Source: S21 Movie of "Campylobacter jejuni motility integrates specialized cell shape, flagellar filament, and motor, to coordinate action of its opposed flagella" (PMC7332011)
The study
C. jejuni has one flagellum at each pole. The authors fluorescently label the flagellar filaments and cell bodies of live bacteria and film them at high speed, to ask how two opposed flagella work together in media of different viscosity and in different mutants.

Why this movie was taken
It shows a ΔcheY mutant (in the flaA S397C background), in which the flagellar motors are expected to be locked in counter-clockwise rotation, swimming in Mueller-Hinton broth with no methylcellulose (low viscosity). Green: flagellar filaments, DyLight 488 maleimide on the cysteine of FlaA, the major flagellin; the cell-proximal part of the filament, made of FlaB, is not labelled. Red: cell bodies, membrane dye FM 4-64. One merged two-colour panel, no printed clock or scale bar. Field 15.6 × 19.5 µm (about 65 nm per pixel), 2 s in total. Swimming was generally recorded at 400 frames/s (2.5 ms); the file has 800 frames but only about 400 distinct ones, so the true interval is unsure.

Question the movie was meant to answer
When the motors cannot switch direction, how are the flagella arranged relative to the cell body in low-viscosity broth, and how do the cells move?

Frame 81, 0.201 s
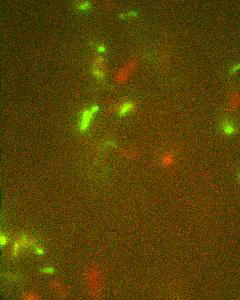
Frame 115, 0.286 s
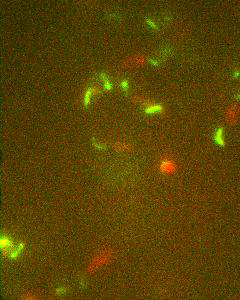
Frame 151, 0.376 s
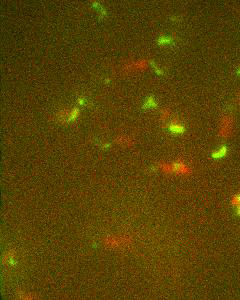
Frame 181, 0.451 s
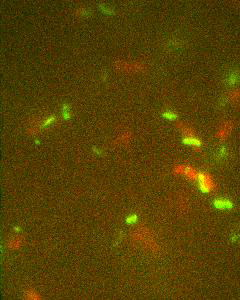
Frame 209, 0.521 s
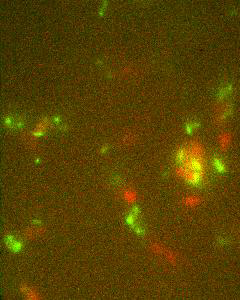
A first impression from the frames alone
A long body follows a tight clockwise arc, and a similar body then repeats almost the same arc: possibly one cell in near-closed circles. Seen: a long body rises from the bottom edge at about 0.20 s. It bends through lengthwise-horizontal at about 0.38-0.40 s, turns down and reaches the bottom edge further right at about 0.68 s. A body reappears near the original entry point at about 0.91-0.97 s, rises, bends the same way through about 1.20-1.26 s and heads down toward the right by about 1.48 s. By eye the first arc has a radius of only about 3 µm, just over one body length; the second is wider. The notes treated these as separate cells bending. Established: swimmers near a wall can circle because flagella and body roll in opposite directions. Inference: this may be one ΔcheY cell in repeated loops, with an unswitching motor preventing escape by reversal. Identity is not proven, because the cell is out of view for about 0.2 s and another swimmer overlaps the re-entry. Closing the loop off-field would need a speed at least as high as on the visible arc.

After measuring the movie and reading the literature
One non-switching Campylobacter swims in tight circles
A Campylobacter cell whose motors are expected not to reverse swims most of a circle about five micrometres across, leaves the view, and what is very probably the same cell returns just when and where that circle predicts and begins a second, wider turn that straightens out.

Campylobacter jejuni carries a flagellum at each end. Without CheY its motors should turn only counter-clockwise, so a cell cannot back out of its path. The first reader saw a long body trace a tight arc, leave, and a similar body repeat it. What these files cannot test comes first: height above glass is unrecorded, and no matched wild-type tracking exists, so the cause of the circling is inferred.

The arc is real. In one body, over frames 61-281, the path fits a circle of radius 2.64 µm, about 1.3 body lengths, with 0.11 µm scatter; the body axis turns 254°. At that rate a lap takes 0.80-0.84 s; a body re-enters 0.77-0.795 s after the first entry, within a few pixels and about 23° of heading. Closing the hidden part needs 20.3 µm/s, against 19.8 µm/s on the visible circle. Both passes show a body of 2.0-2.1 µm, longer than most, equal in membrane brightness, with one dim trailing filament. I put one cell at 0.92; the hidden interval and an overlapping swimmer keep this an inference. Against a stable orbit, pass 2 is shifted by about 2.5 µm, wider, and almost straight after crossing other cells.

S8, also ΔcheY, gives one cell that needs no identity argument: it stays in view and turns 760°, at 7.3 µm/s, path/turn about 0.9 µm, with filaments at both ends for part of the time. Multi-loop circling was thus seen in 1 of 4 other movies. In the wild-type low-viscosity panel of S2, one cell arcs 148° with its filament leading, and an apparent loop was rejected on inspection. Curved swimming is therefore not special to ΔcheY on this evidence.

Why circle? In S21, 14 of 22 merged track groups turn clockwise, 3 counter-clockwise and 5 run straight (p=0.013). A shared sense favours drag near one glass surface, the effect described for H. pylori, where CCW pushers circle clockwise. Against it, at least one wrapped cell truly turns the other way, most S8 tracks are straight, and the two loops differ in size. A two-flagella model allows straight paths or circles either way near walls. I give the wall about 0.6 as main cause; built-in asymmetry remains open.

The paper's passages read, Figs 1-4, S1 and S6 Figs and reviewer responses do not report circling. What is new is two looping C. jejuni ΔcheY cells; the kind of behaviour is known. Its modest interest is the paper's own open question of how cells with two extended filaments make progress.

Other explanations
1) Two different cells on similar arcs (about 0.08). For: hidden gap, overlap with a short swimmer in frames 371-411, 23° heading difference, shifted second arc. Against: timing, place, unusual length, red level and filament pattern.
2) Curvature built into the cell (bent body, off-axis hook, unequal filaments), no wall needed (about 0.3, alone or with a wall). For: R is 1.3 body lengths; S8 cell about 0.9 µm; the S8 cell dims at frames 340-412 and may change depth; turning varies between cells. Against: shared sense in S21.
3) Flow or stage drift (below 0.02): stuck cell fixed, cells travel in many directions.
4) Projection of a wide helical path (about 0.05): body width and red peak are constant over clean segments of pass 1.
5) Contact with other cells (below 0.05 for pass 1, which is steady while largely alone; possible for the break-up of pass 2, which crosses others in frames 505-561).

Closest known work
PMC7834020, H. pylori (passages opened), nearest: near glass, pushers with CCW left-handed filaments circle clockwise, pullers the reverse; without CheY the CW bias is zero. Same: effect, no CheY. Differs: unipolar tuft.
PMC6356978, two-flagella model (passages opened): near walls it goes straight, circles in either sense or escapes; a one-flagellum model stays in a bound circle. Differs: simulation.
PMC6158295, bipolar H. suis (passages opened): extended/wrapped runs straight or curved; no closed wall circles in passages read.
PMC10790790, C. jejuni velocities (passages opened): no paths found.
PMC4438609, E. coli wall circles (abstract only).
Left as new: tight repeated looping by individual two-ended C. jejuni ΔcheY cells, n=2 (S21 and S8), not found in print in the searches made.

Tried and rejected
The a check tracker jumped to a neighbour after frame 190 and was replaced. Pass-2 points at frames 355-369 in a check sit on the short neighbour, so whole-pass-2 circle fits are not used; entry was remeasured. A check stopped on an empty mask and was redone. The 20 v 5 turning count contained two pivots, one fragment of this cell and one mix-up; trimmed to 18 v 3, then 14 v 3 after merging possible fragments, which weakened p from 0.0015 to 0.013. Merging was deliberately loose and some links may join different cells. At other cut-offs the grouped count is 14 v 5 (10°), 11 v 2 (30°), 8 v 0 (45°). The S2 bias (6 v 2) is not significant (p=0.29). The 232° S2 track was rejected by eye.

